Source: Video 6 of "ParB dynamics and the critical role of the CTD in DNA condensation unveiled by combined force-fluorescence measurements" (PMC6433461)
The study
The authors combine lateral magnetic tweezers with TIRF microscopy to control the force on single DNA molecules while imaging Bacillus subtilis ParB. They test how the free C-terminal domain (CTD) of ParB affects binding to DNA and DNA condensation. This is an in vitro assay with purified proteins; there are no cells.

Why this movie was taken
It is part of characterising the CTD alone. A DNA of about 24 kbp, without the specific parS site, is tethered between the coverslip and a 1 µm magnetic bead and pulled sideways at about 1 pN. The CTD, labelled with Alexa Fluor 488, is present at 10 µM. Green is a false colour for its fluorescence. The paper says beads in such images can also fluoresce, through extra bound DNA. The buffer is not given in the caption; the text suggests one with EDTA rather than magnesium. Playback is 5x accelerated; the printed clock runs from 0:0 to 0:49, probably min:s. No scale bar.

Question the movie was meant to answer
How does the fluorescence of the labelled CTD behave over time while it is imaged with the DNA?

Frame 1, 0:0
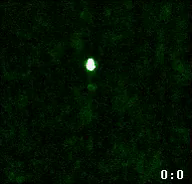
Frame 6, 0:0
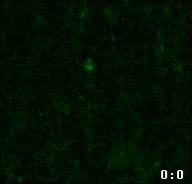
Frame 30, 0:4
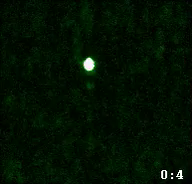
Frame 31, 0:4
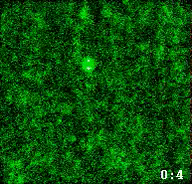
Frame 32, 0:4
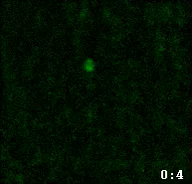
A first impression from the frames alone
A CTD spot recurs at one place on DNA that has no parS. Seen: a compact spot recurs beside the bead from 0:0 to 0:49 and moves partly with it. It remains when the bead is very dim (0:28, 0:41). Known: CTD binds DNA without parS, so fairly even decoration would be expected. DNA nearer the bead should also sit higher in the TIRF field and look dimmer than DNA near the anchor, yet this is the clearest point on the line. Inference: it may be a long-lived CTD cluster, a small local bridge or loop too short to move the bead, a preferred sequence or DNA defect, or a labelled aggregate stuck on the DNA. A local cluster formed by CTD alone, without global condensation, would be notable. A bead-scattering artefact is still possible.

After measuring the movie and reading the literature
A persistent bright protein spot on stretched DNA
On the single stretched DNA molecule filmed with a fluorescent piece of the ParB protein, one bright spot stays in place for 49 seconds and swings sideways about half as far as the bead, so it is probably on the DNA, but one molecule cannot tell a protein cluster from a stuck clump or a kink in the DNA.

What cannot be tested comes first. There is one CTD movie, one tether and one spot (1 of 1), with no DNA stain, wash or force step. The cause of the spot, and whether it recurs on other CTD tethers, are untested.

The C-terminal domain (CTD) of ParB binds DNA without parS, so a bathed tether should glow roughly evenly, dimming towards the raised bead. Here the brightest point below the bead is a compact spot about 21 px from its centre: 13.4±0.4 units above flanks, in 10 of 10 time windows, axially fixed.

Is it on the DNA? Probably (about 80%). The bead's thermal swing is the test. The spot follows 0.51 (0.44-0.60) of it; clumps lower down follow none. The result holds with the bead dim, 0.45 (0.28-0.64), and bright, 0.55 (0.39-0.66). That disfavours a ghost of the bead (expected 1), a speck (0), and a speck plus ghost (near 0 when the bead is dim). Spot brightness rises far less than the bead's, and there is no matching excess beside or above the bead. Against this: the slope is below the 0.75-0.8 expected for a straight tether; a fit with a static part gives 0.9 (0.7-1.18), compatible with bead-locking, though the same fit overestimates the bead (1.3); and spot brightness does follow the bead. Partial sticking of the DNA could explain the low slope, but the anchor is unseen.

What is it? Undecided. It loses 11% in 49 s (95%: loss of 28% to gain of 6%), less than crosslinked ParB label without scavenger but compatible with scavenger. Labelled CTD looks more retarded than unlabelled CTD on the authors' gel at the top concentration (my reading), so an aggregate is credible. A DNA defect is equally untested.

Other movies use labelled ParB. The same detector finds no equally isolated near-bead spot in 4 of 5; video 9 has weaker bumps and video 10 is too noisy to be a negative. The CTD-in-EDTA still shows no obvious dot. The response image of ParB + CTD-AF has one on the upper tether, and Fig 2's legend says signal varies along and between molecules.

The nearest paper is the source itself. What remains new is one spot's persistence and motion. Published ParB clusters rely on N-terminal contacts, and one short DNA per CTD dimer argues against simple CTD bridging. The first reader's observation stands on this molecule; the notable reading, a CTD-only cluster, is not excluded but unsupported by any discriminating test.

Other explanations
(1) Bead ghost or bead-scatter feature, about 10%. For: brightness follows the bead; two-component fit allows slope 1; video 9 shows faint rings and weak line bumps. Against: one-component slope about 0.5; spot-to-bead ratio falls 0.186 to 0.088; no excess in other directions.
(2) Fixed surface speck plus bead ghost at the same row, about 6%. For: would explain both the dim-bead remainder and slope 0.5. Against: when the bead is dim a ghost adds little and the spot should barely move, yet it moves 0.45 (0.28-0.64).
(3) Surface speck alone, about 4%. Against: it moves; real specks at rows 116 and 145 do not.
(4) DNA partly stuck to the glass, so only the upper part swings. For: slope falls steeply to near 0 by row 100. Against: weak motion to about row 130. Alters the position on the DNA, not the spot's reality.
(5) Labelled aggregate on DNA, about 35%. For: 10 µM labelled CTD; at 5000 nM labelled CTD2 gives a slower-running smear than unlabelled on the gel (my reading); dot plus surface specks in response image 1. Against: little fading (weak).
(6) DNA loop, kink or damage, about 25-30%. Untested.
(7) Display processing and codec affect contrast and the dark gap; they do not give intermediate motion.

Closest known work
Nearest: PMC6433461 (source, opened in passages and figures): CTD binds parS-free DNA in EDTA and exchanges; uneven ParB signal along DNA; an uncommented dot with ParB + CTD-AF. Left as new: only the measured persistence and motion of one spot on one CTD-alone tether.
PMC5731820 (opened, passages): isolated CTD binds DNA non-specifically; one 15 bp DNA per CTD dimer; free CTD decondenses networks. Differs: bulk, no imaged CTD focus; its stoichiometry argues against simple dimer bridging.
PMC5831119 (opened, passages): same method with ParB; DNA near the bead invisible. Differs: ParB, no spot in passages read.
PMC10681803 (opened, passages): ParB clusters on stretched parS DNA through N-terminal contacts. Differs: full length, parS, CTP.
PMC11317135 (opened, passages): ParB condensates through the N-terminal domain; CTD involvement not excluded. Differs: full length.
PMC4333373, PMC8299390: search results only, not opened.

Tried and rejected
Proportional bead ghost; ring around the bead; surface speck alone; speck plus ghost, tested by bead-brightness thirds and disfavoured. Early peak-based slope 0.86 used 149 selected frames within 8 px of the bead and is biased up. Two-component fit is biased high (bead 1.3) and not relied on, but reported. Blinking or unbinding: bead-adjusted residual autocorrelation about 0. No pixel size, so no absolute distances. Fading rules out time constants up to about 50 s poorly fitted, not slower ones.

